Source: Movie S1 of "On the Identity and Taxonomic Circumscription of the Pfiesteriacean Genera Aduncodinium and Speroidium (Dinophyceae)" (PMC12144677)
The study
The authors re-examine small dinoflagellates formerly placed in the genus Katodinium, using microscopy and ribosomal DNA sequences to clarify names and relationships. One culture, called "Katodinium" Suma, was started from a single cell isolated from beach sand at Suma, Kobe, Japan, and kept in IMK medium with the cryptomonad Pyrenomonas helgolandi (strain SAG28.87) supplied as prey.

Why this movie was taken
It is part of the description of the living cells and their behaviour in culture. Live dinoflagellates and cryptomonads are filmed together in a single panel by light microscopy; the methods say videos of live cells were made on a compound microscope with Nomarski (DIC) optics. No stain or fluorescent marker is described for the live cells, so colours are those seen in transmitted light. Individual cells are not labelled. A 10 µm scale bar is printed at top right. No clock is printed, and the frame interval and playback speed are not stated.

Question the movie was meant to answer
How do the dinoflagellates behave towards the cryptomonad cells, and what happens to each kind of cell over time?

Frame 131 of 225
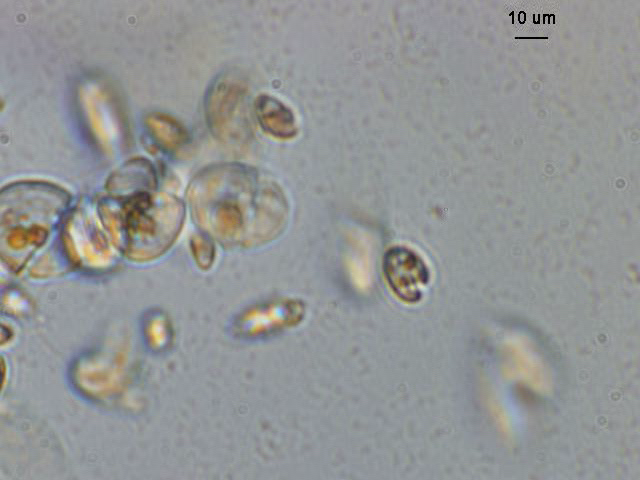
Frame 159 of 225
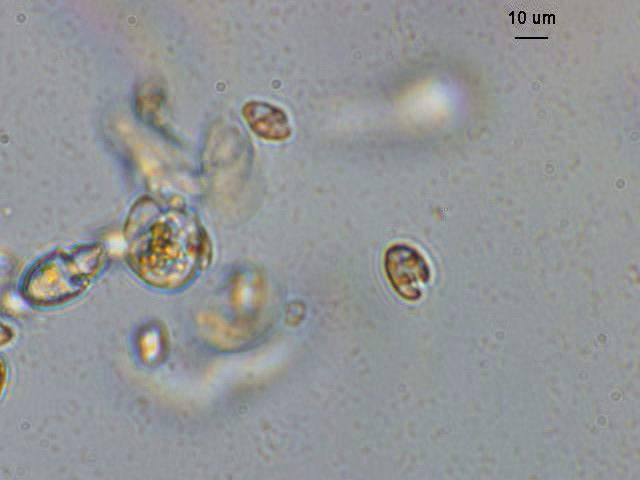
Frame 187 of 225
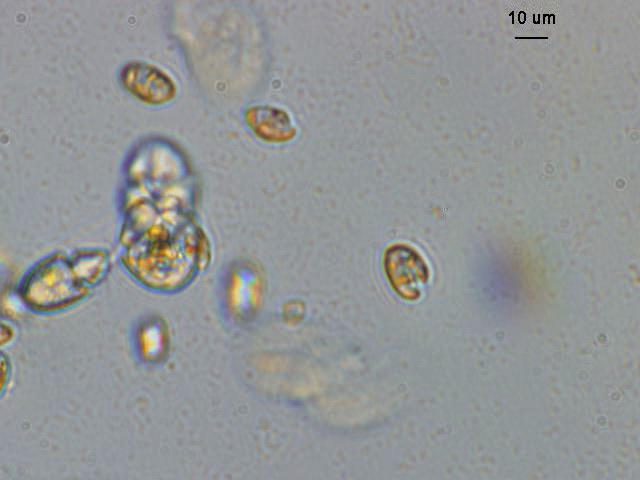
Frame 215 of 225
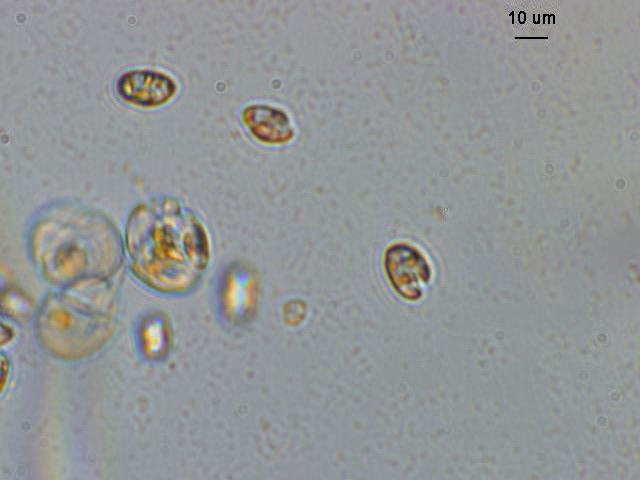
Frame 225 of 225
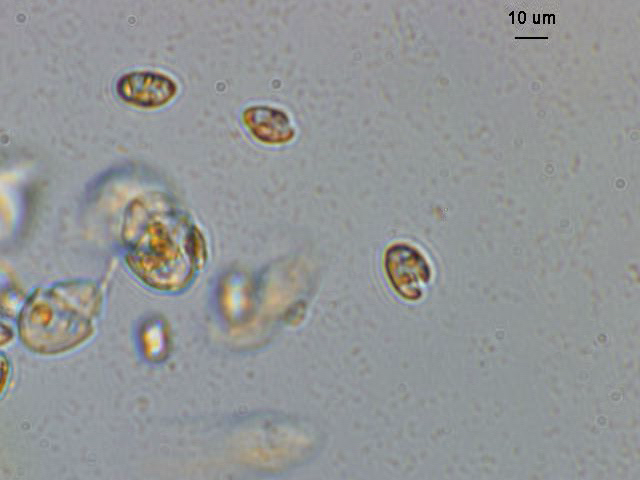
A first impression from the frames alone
One dinoflagellate holds a peduncle-like stalk toward a recently fed dinoflagellate. The neighbour keeps its smaller half aimed at the feeder. A pale straight stalk bridges the two cells in many frames between about 159 and 225. The fed cells show this same posture toward cryptomonads, yet intact cryptomonads nearby are ignored. Possible readings are theft of a meal, cannibalism, probing for leaked prey material, or pair contact before fusion. No pigment is seen in the stalk. The feeder does not clearly shrink, and the tip may fall short at the end. The stalk is seen; calling it a peduncle is inference.

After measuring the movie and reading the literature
One dinoflagellate points a feeding-tube-like rod at another
In one pair of cells in one movie, a single-celled predator stays beside a recently fed cell of its own kind and reaches that cell's girdle groove with a rod that looks like its feeding tube, but true attachment and any transfer of food could not be tested.

What could not be tested comes first. There is one movie and one pair, with no focus series, dye or electron microscopy. Whether the cells are truly attached, and whether anything passes between them, stays open; the only transfer measure available failed on a meal that is plainly visible.

Aduncodinium glandula feeds by pushing a tube, the peduncle, from its ventral groove and drawing in the contents of an alga. One cell does this here to a cryptomonad. A second cell then lies against it, from about frame 72. When the two part slightly at frame 158, a pale straight rod bridges the gap. It is clear in 36 of 68 frames, ambiguous in 19 and obscured or weak in 13. In 224 and 225, after another cell pushes between them, it goes with the second cell and ends bluntly, about 6 and then 2 µm short of the first. The rod is therefore real and belongs to the neighbour.

It is probably a peduncle (inference, 80%). It has the width of the undoubted one in 5 of 6 frames, lies along the route the paper describes and is not seen to beat. Against this, its contrast exceeds background only narrowly in frame 225, and a flagellum is not excluded: a finer line nearby, which I used for comparison, rose above controls in 1 of 4 frames and did not differ in width.

Its far end lies at the first cell's girdle notch in the clear frames up to about 220, even while the neighbour shifts. That suggests contact (70%), but overlap in depth could look the same. Of three prolonged contacts with this feeder, only this one shows a rod, so nothing general about the species follows. No particles move along the rod. The likeliest reading for this pair is probing, or a failed feeding attempt, on a conspecific or on residue at its surface. Theft or cannibalism is about 8%.

The paper describes tube feeding and scrambling for prey, but no contact between conspecifics in what I read. Fig 2H includes this pair and a pale bridge without comment; the other figures opened and the supplement add nothing. Cannibalism is known in Oxyrrhis and related predators eat other dinoflagellates. What remains new is one example of a peduncle-like rod aimed at a conspecific, and older feeding papers I could not open might already report it.

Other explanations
1. Longitudinal flagellum of the neighbour as anchor. For: it leaves the sulcus and trails past the hyposome (drawings in Fig 4). Against: the rod is stiff, blunt and as wide as the peduncle. My comparison with a fine flagellum-like line nearby is weak: a search found that line above clear-medium controls in only 1 of 4 frames (200: 8.5 against 4.1 and 2.2; not in 196, 204 or 208), and an earlier fixed segment missed it. About 12%.

2. Halo between two close cells. Possible in part of 158-210; ruled out in 222, 224 and 225, where the rod stands in clear medium. About 3% for the whole.

3. Strand of mucus or leaked prey. A straight free end in 224-225 argues against it. About 5%.

These three and the peduncle (80%) are alternatives for what the rod is. The following are alternatives for what it does.

4. Successful cannibalism or meal theft: no transfer seen, assay insensitive. About 8%.

5. Gamete pairing: partners separate and no fusion is seen; the movie is too short to exclude an early stage. About 4%.

6. Probing residue on the feeder's surface rather than the feeder: cannot be separated from the best explanation.

7. Overlap in depth with no contact: cannot be excluded without a focus series. About 30%.

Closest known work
Nearest opened: PMC12144677 (same cells): peduncle feeding on a cryptomonad and a diatom, and scrambling around prey. Left as new: 1 pair in which a peduncle-like rod points at a conspecific; the paper shows it unlabelled.
PMC13498770 (passages opened): Pfiesteria-like relatives feed on other microalgae including dinoflagellates; swarming in A. glandula cited to Jang et al. 2016. No conspecific peduncle contact in passages read.
PMC5029500 (passages opened): Oxyrrhis marina is cannibalistic when food is scarce, usually about 2% of cells, with ingested conspecifics seen by electron microscopy. Same: own species as target. Differs: engulfment in a distant genus, proven ingestion.
PMC3849724 (passages opened): review of peduncle feeding and of dinoflagellates eating other dinoflagellates.
Not opened (not in the open collection): Spero and Moree 1981, Jang et al. 2016. Either might already report this.

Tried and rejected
Orange-pigment transfer assay: failed its positive control, the visible meal in frames 1-57. Template tracking of the neighbour: correlation fell to 0.36-0.48 at 215-218, so positions there were read by eye. Flagellum comparison: frame 1 profile missed the flagellum, fixed segment missed the fine line, search found it above controls in 1 of 4 frames; the fine line's width (4-5 px) did not differ from the rod's, so width does not separate them. The statement that many cells crowding this feeder supports feeding was dropped: those cells show no rod. Ten literature searches found no report of peduncle attachment between conspecific pfiesteriaceans.

